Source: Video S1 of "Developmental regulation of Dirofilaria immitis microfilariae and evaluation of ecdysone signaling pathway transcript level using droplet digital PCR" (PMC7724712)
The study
The authors take microfilariae of the dog heartworm, Dirofilaria immitis (Missouri strain), from the blood of infected dogs, keep them in culture at 26 °C under various conditions meant to resemble the mosquito host, and follow their form, motility and gene transcripts.

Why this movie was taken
It is one of four movies, one for each form the authors distinguish in culture; this one shows the microfilaria, the form present when the parasites are first extracted from blood. One live, unlabelled larva is filmed in a single greyscale transmitted-light view, with no fluorescent marker. The black bands at left and right are only padding. The scale bar at lower right appears to read 50 µm. No clock is printed, and the frame interval, the culture medium and the time since extraction are not stated for this movie; many frames are repeats. The paper does not identify the faint objects in the background.

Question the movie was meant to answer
Does a larva at the microfilaria stage move, and if so, how?

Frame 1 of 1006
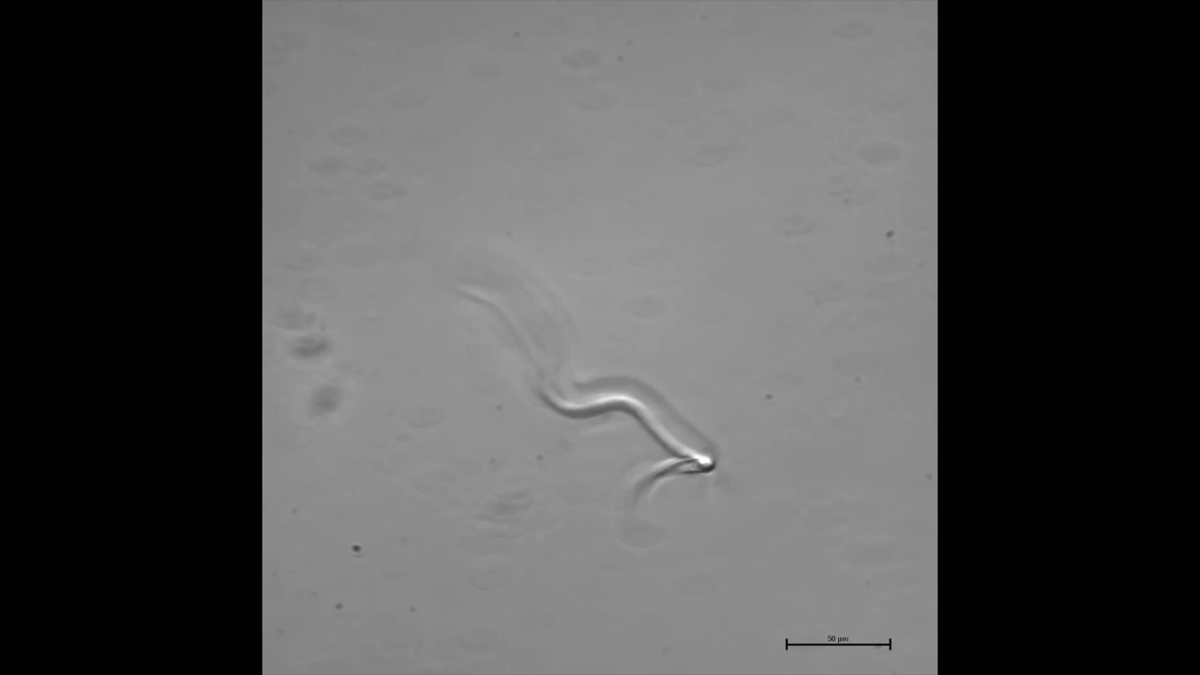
The system is a single heartworm microfilaria, the pre-larval stage that circulates in dog blood and resumes development only after a mosquito takes it up. In nematodes generally, a flexible cuticle encloses a pressurised body whose wall muscles all run lengthwise. With no circular muscle, the worm bends by shortening one side while the opposite side relaxes; excitatory cholinergic and inhibitory GABA motor neurons coordinate this alternation. Bends that travel along the body can push the worm through fluid, whereas bends that merely alternate in place thrash it about. The movie asks whether this stage moves, and which of these patterns it uses.

Here the larva is strongly bent: its mid-body holds an S-shaped pair of opposite curves, so muscle is probably shortened on opposite sides in neighbouring regions, and a hairpin-like turn leads to one end. The other end appears as several faint, parallel contours, most likely because it lies well out of the focal plane, so the larva is probably bent in depth as well as sideways. Roughly 200 µm can be traced, against about 300 µm known for this species (PMC3598535), so part of the body probably lies out of focus. Head and tail cannot be told apart yet, and one frame cannot show whether the bends travel.

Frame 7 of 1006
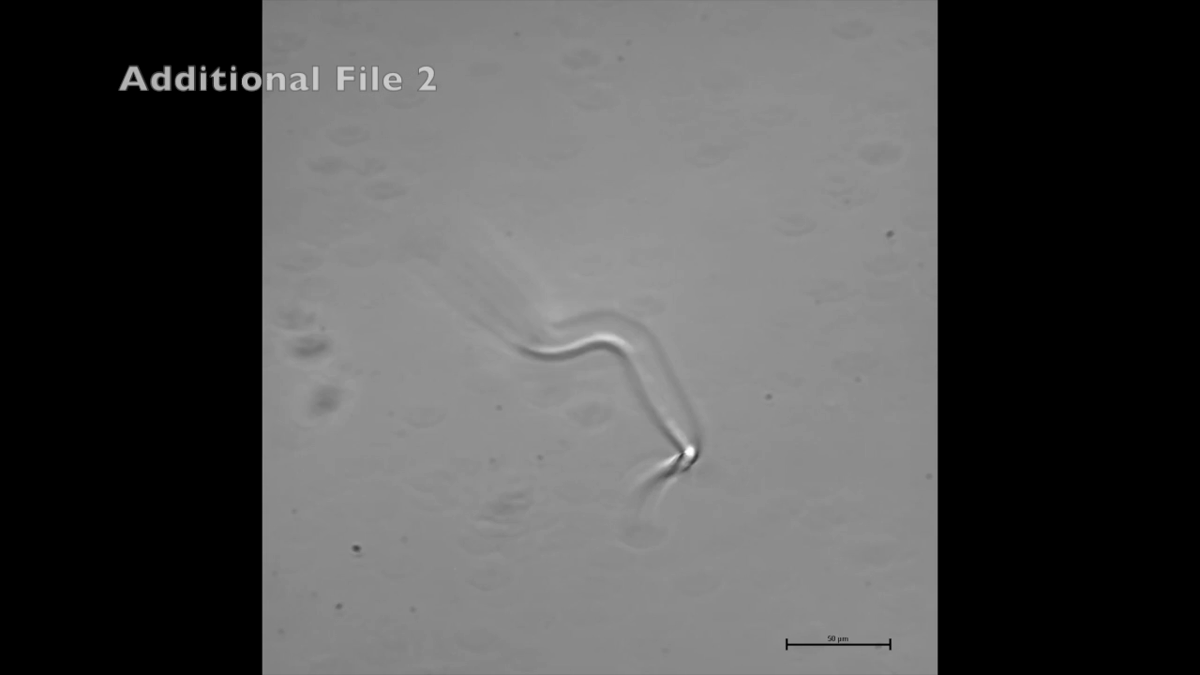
The larva is actively swinging its body: the mid-body has been carried sideways by roughly 25–30 µm, while the hairpin turn has shifted only about 10 µm. The surrounding particles stay put, so the larva's own muscle, rather than fluid flow or stage drift, most likely drives this. The S-shaped pair of curves survives the swing, which suggests that opposite-side contraction in neighbouring regions is being held or passed on smoothly rather than relaxed.

The stretch between the nearer curve and the hairpin lengthens from about 50 to 65 µm and steepens. A bend travelling along the body could do this, but so could the body sliding through its turn or tilting into focus; without body landmarks, these cannot be separated. The short limb beyond the hairpin also changes angle. The opposite end sharpens briefly and then spreads out again, so it is moving through the focal plane as well as across it. The microfilaria is therefore motile, but this one stroke does not establish sustained travel.

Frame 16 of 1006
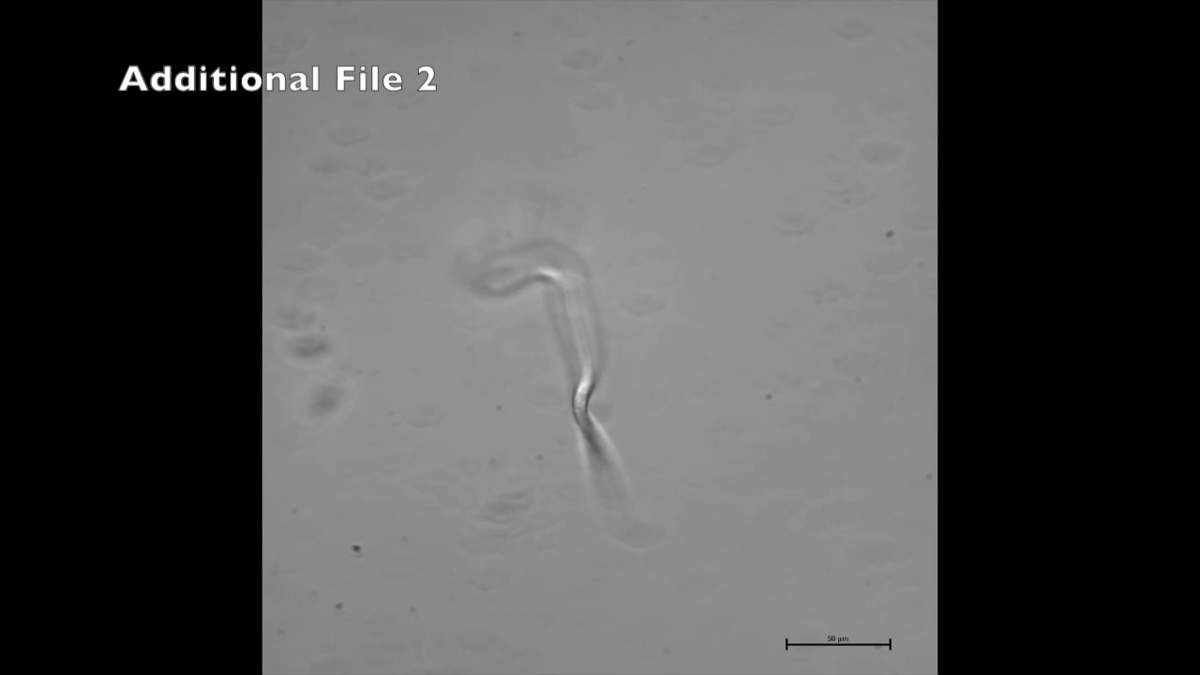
The larva is unbending at one turn while tightening another, so it swings most of its body across the field. The former hairpin, already open to roughly a right angle, moves about 55 µm and becomes nearly straight with a slight kink. Muscle on its inner side is probably relaxing as the opposite side shortens. The next curve moves about 45 µm and sharpens, and the fanned end folds into a hook, suggesting stronger one-sided contraction there.

The distance between these two bends stays near 60–65 µm, so the earlier lengthening has not continued. Instead, the visible limb beyond the straightening turn grows from about 40 to 65 µm, while its tip keeps pointing at the same faint, stationary object. The bends may be shifting along the body away from this end, although refocusing could also lengthen the limb. The tip may be loosely held there, making this a pivoting thrash; net travel remains unproven.

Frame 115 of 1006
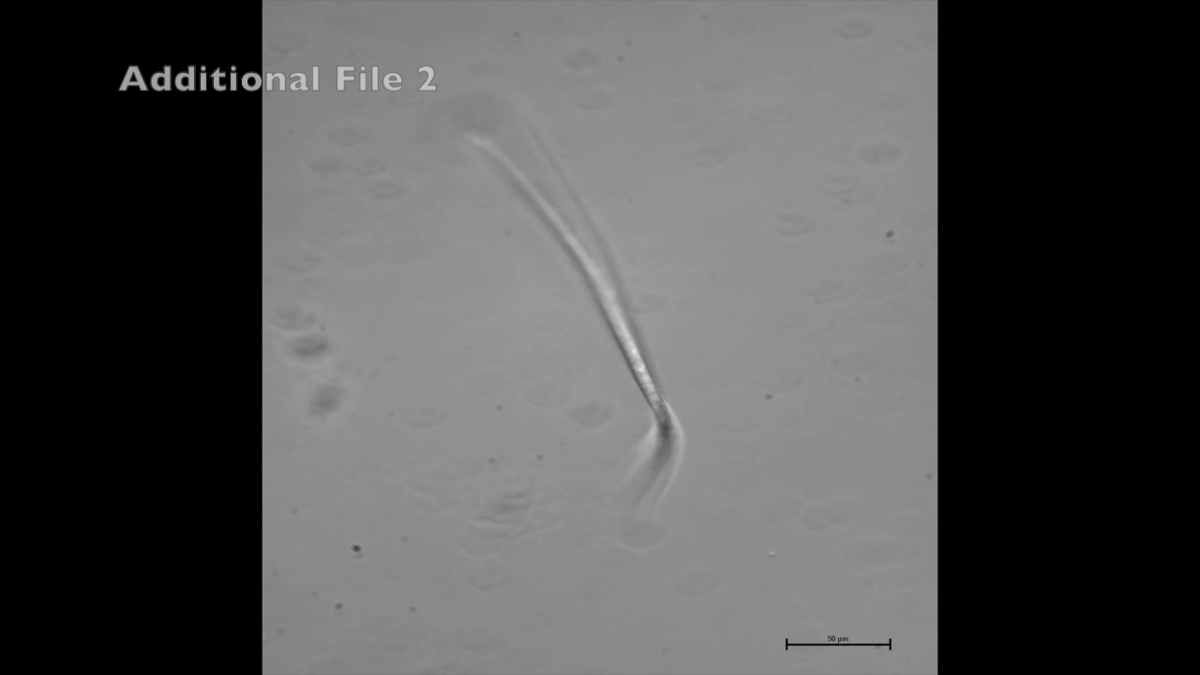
The larva bends and straightens repeatedly while one end stays near the same stationary object, which strengthens the case for tethered thrashing over swimming. It first throws opposite curves along the body with a hook near that end, then makes a sharp turn, unbends almost fully, turns sharply again, and finishes with a long, gently curved body and one remaining bend. This sequence fits muscle contraction switching sides, with relaxation between strokes.

At least one of these strokes travels along the body, away from the tethered end. Between frames 29 and 53 a curve moves from roughly 85 to 165 µm from the object, and an opposite curve follows it from about 65 to 135 µm. Both go too far for tilt alone, so contraction is probably being passed toward the free end on alternating sides.

The opposite end reaches out, pulls back and extends again, so the displaced body does not amount to net travel. The visible near end shifts perhaps 15–25 µm from the object at times, with a thin strand briefly joining the two. The hold may therefore act through something slender, either the larva's own tapered tip or an adhesive thread. At fullest reach about 250 µm is traceable, supporting the view that earlier missing length was out of focus.

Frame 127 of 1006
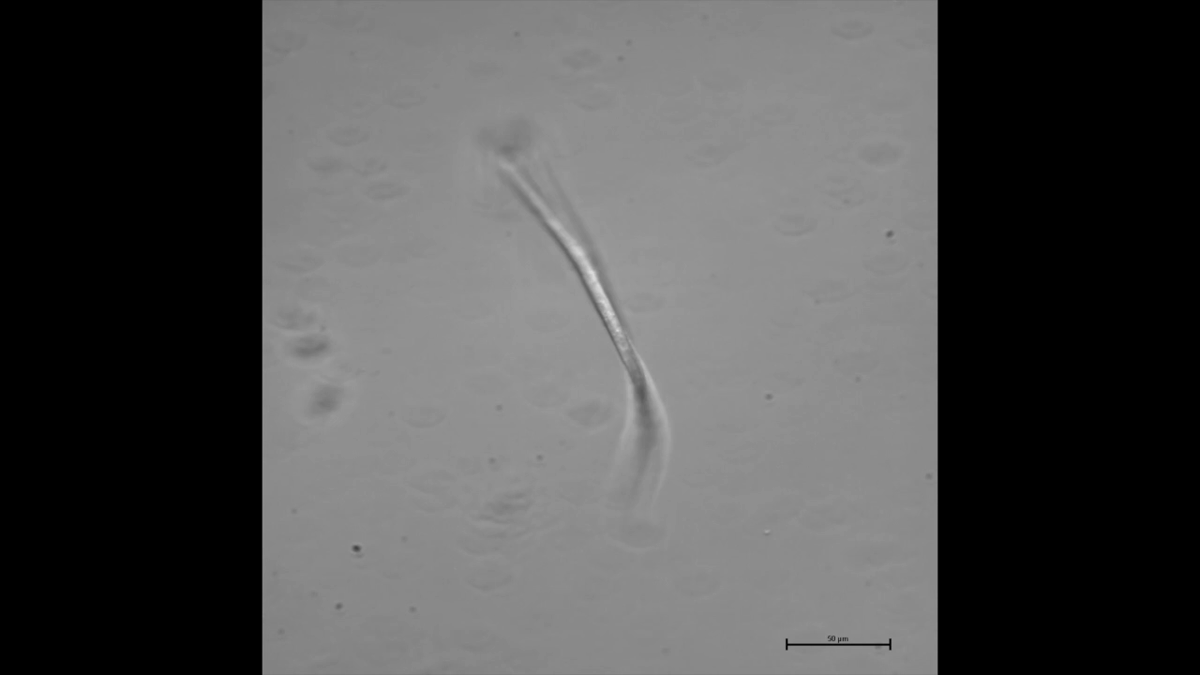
The larva makes a small, partial stroke instead of another full thrash: it softens its remaining sharp bend and draws its free end back by about 15–20 µm. The start of the bend moves from roughly 55 to 75 µm from the end that stays beside the stationary object, while the limb between becomes a gentle curve. Muscle on the inner side is probably relaxing as curvature spreads along the body. This modestly supports bends running away from that end, although much of the shift comes in one step and a change of tilt could mimic it.

The free tip darkens into a compact blur, so it probably turns steeply toward or away from the viewer; the body's shorter reach would then reflect three-dimensional bending, not a shrinking larva. Both ends stay blurred during this slow movement while the mid-body is sharp, so the larva arches across the focal plane with its ends outside it. Still no net travel appears.

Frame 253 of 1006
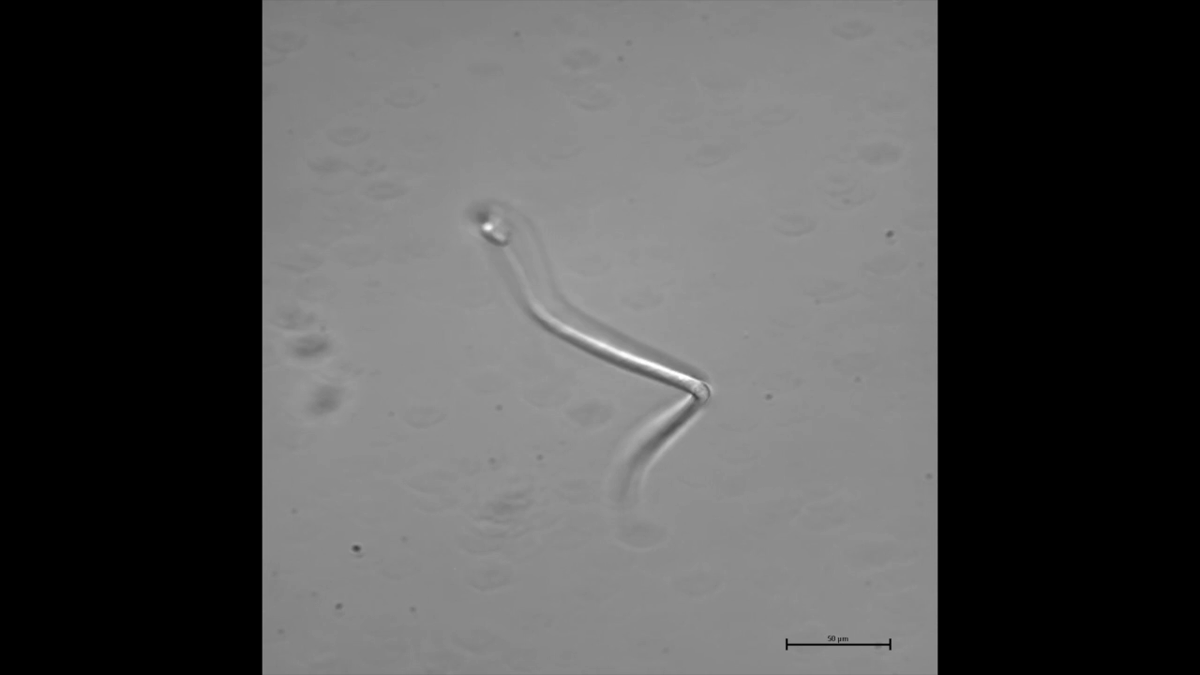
The larva resumes full thrashing: it folds near the tethered end, throws opposite curves along its body, arches, zigzags, and finishes with one sharp turn and an opposite curve farther along. The end beside the stationary object stays within about 20 µm of it, while the free end swings widely and finishes about 40 µm closer in, so tethering still fits and no net travel appears.

The bends travel along the body toward the free end, one after another. From frame 149 to 217 one curve moves from about 70 to 195 µm from the object, with an opposite curve following from about 55 to 145 µm. A new turn then forms beside the object and moves from about 45 to 85 µm by the last frame, while the curve ahead of it goes from about 100 to 170 µm. Muscle contraction is therefore probably handed from the held end outward on alternating sides. In forward-swimming nematodes waves run head to tail, so the tethered end may be the head, unless the larva is reversing: in C. elegans, reversals send bends from tail to head (PMC5780044).

The small ring at the sharp turn is probably body running along the line of sight; projection therefore exaggerates such turns, and my earlier reading of sharpness as strong contraction was too simple.

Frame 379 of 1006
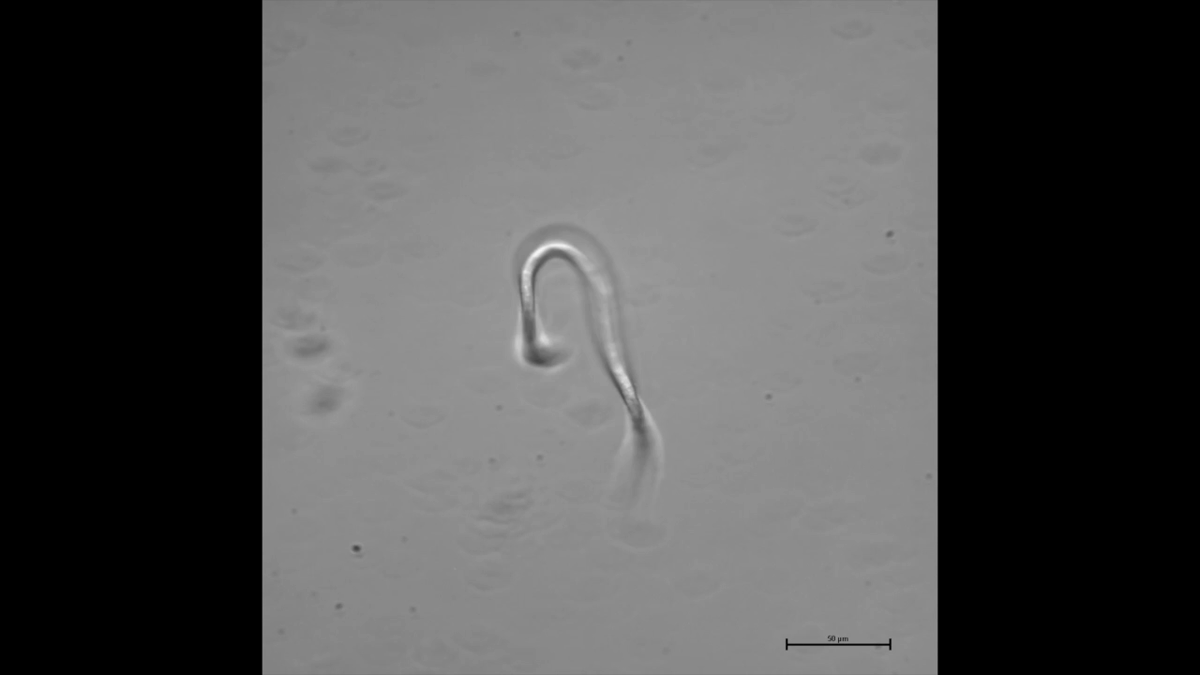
The larva swings upright, nearly unbends, then folds its free half into a broad hook while its tethered half changes much less. Its reach from the stationary object grows from about 170 to 225 µm and then falls to about 100 µm, yet the near end stays put, so this is again thrashing in place with no net travel.

Its bends now change direction. The curve left from the previous stroke flattens, and a new one appears in the free half and moves from about 50 to 75 µm behind the free tip by frame 281. The free half then leaves focus and reappears bent the other way, probably by swinging in depth. Later another curve starts about 20 µm behind the tip and reaches roughly 70 µm, becoming the broad hook, while the opposite curve next to the tethered half flattens. Contraction is probably now passed from the free tip toward the hold, opposite to the earlier strokes. This weakens my inference that the held end is the head: a nematode that switches between forward and reverse programmes would show both directions.

First the free half blurs, then the tethered half, so the larva also tilts through the focal plane as it bends. A slender end, probably of a second larva, briefly dips into the edge of the field and curls away, so this larva may not be alone.

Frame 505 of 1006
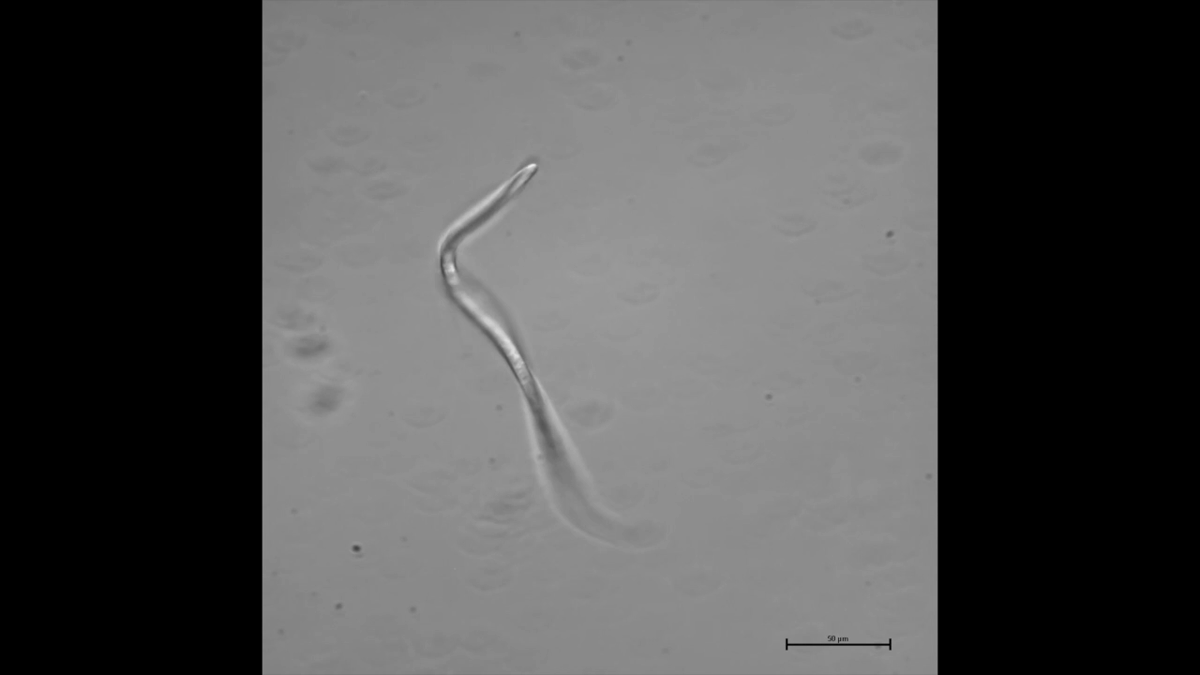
The larva keeps thrashing about one fixed end and briefly unbends almost completely between strokes. It opens the broad hook into a right-angled bend, throws opposite curves in its free half, zigzags along its whole length, straightens, then folds again. Its reach swings from about 100 to 250 µm and back to about 185 µm without net travel. Straightening probably marks a moment when muscle tone on opposite sides is balanced.

The bends keep running from the free tip toward the hold. The hook's bend moves from about 70 to 100 µm behind the tip by frame 403. A new hook then forms at the tip and moves back from about 20 to 65 µm by frame 457, while the opposite curve ahead of it goes from about 60 to 110 µm. Contraction is therefore probably handed backward on alternating sides. The final fold has the opposite sense to the early bend and belongs to a later stroke. The tethered half usually stays long and gently curved, except when a turn forms beside the hold, so its muscle is active too. The free end would be the head if these are forward waves, but that is not settled.

When the held end comes into focus, a thin strand doubles back from it toward the stationary object. This again suggests a hold through a slender tail tip or an adhesive thread.

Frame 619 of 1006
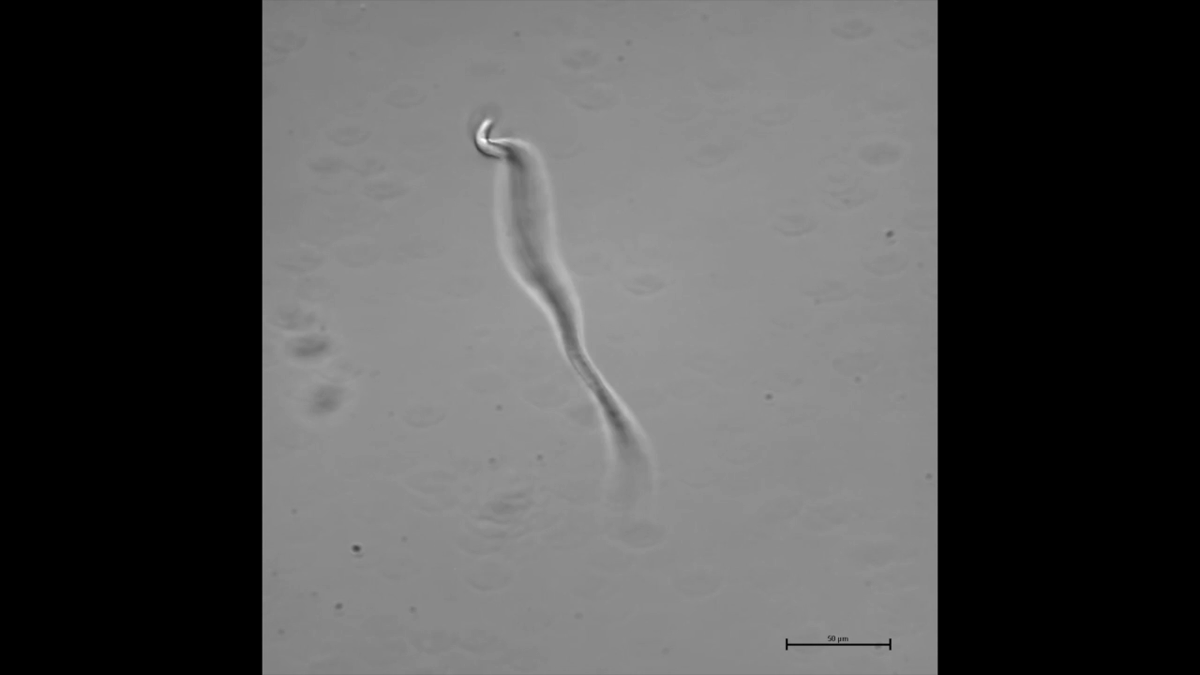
The larva passes a single bend a long way along its body, again toward the held end. One turn, always curving the same way, lies about 70 µm behind the free tip near frame 509, then about 80, 110 and finally 140 µm by frame 611, while the body between it and the hold shortens. It can be followed without a break, so muscle contraction is probably passed along one side. The turn then straightens away, leaving a small hook at the free tip, where the next bend may be starting.

If these are forward-swimming waves, the free end is the head, not the held end as the early strokes suggested. A reversing larva would fit the opposite, so the identity stays open.

At one point the body loops past the stationary object and a thin strand runs back to it, supporting a hold at the very end. Bend travel therefore produces no net travel here. The sharp hook beside a blurred free half shows that the stroke is three-dimensional.

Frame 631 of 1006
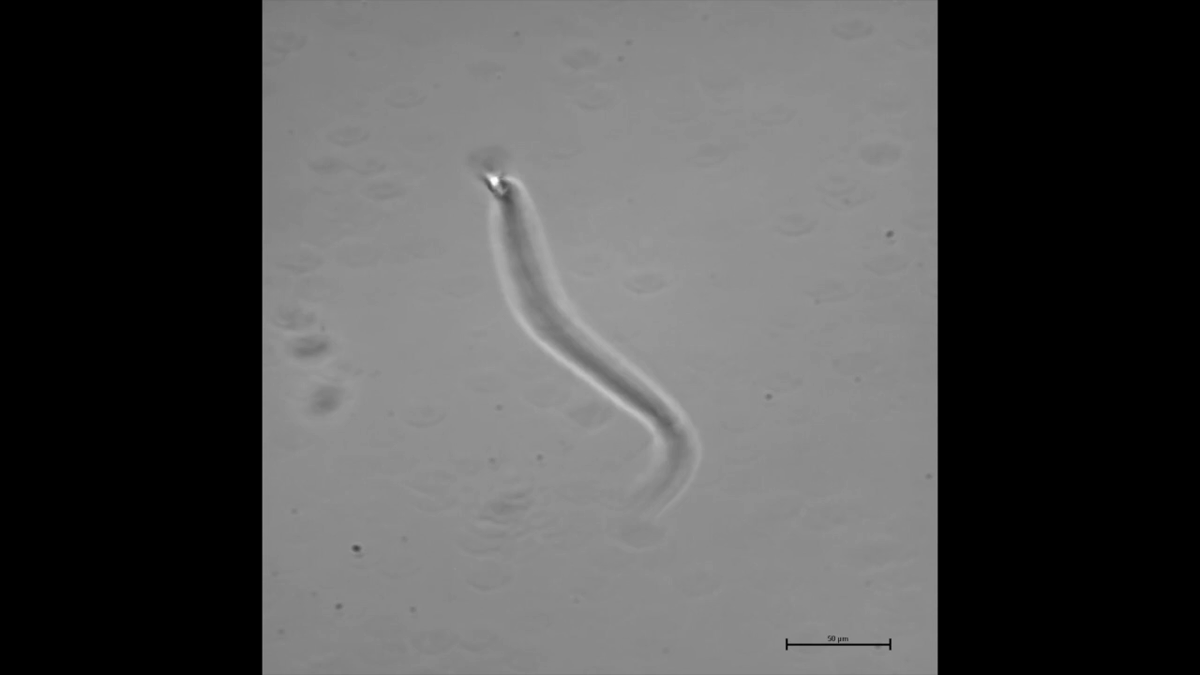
The larva begins a slow new stroke by deepening two opposite curves, so muscle is probably shortening on opposite sides in neighbouring regions. The nearly straight body becomes a clear S, and the curve nearest the hold bows outward by roughly 20 µm. The free tip is drawn back by about the same amount while the held end stays put, so the shorter reach reflects bending, not net travel.

This stroke adds little support for a bend running toward the hold. The curve near the hold grows almost in place, about 50 µm from it, and the curve in the free half shifts only around 10 µm that way, which a change of tilt could produce. The free tip's hook shortens into a compact, bright knot, so the tip probably turns toward or away from the viewer. It does not visibly pass down the body, so my suggestion that it starts the next bend remains unconfirmed. The mid-body's apparent widening is defocus as the larva leaves the focal plane.

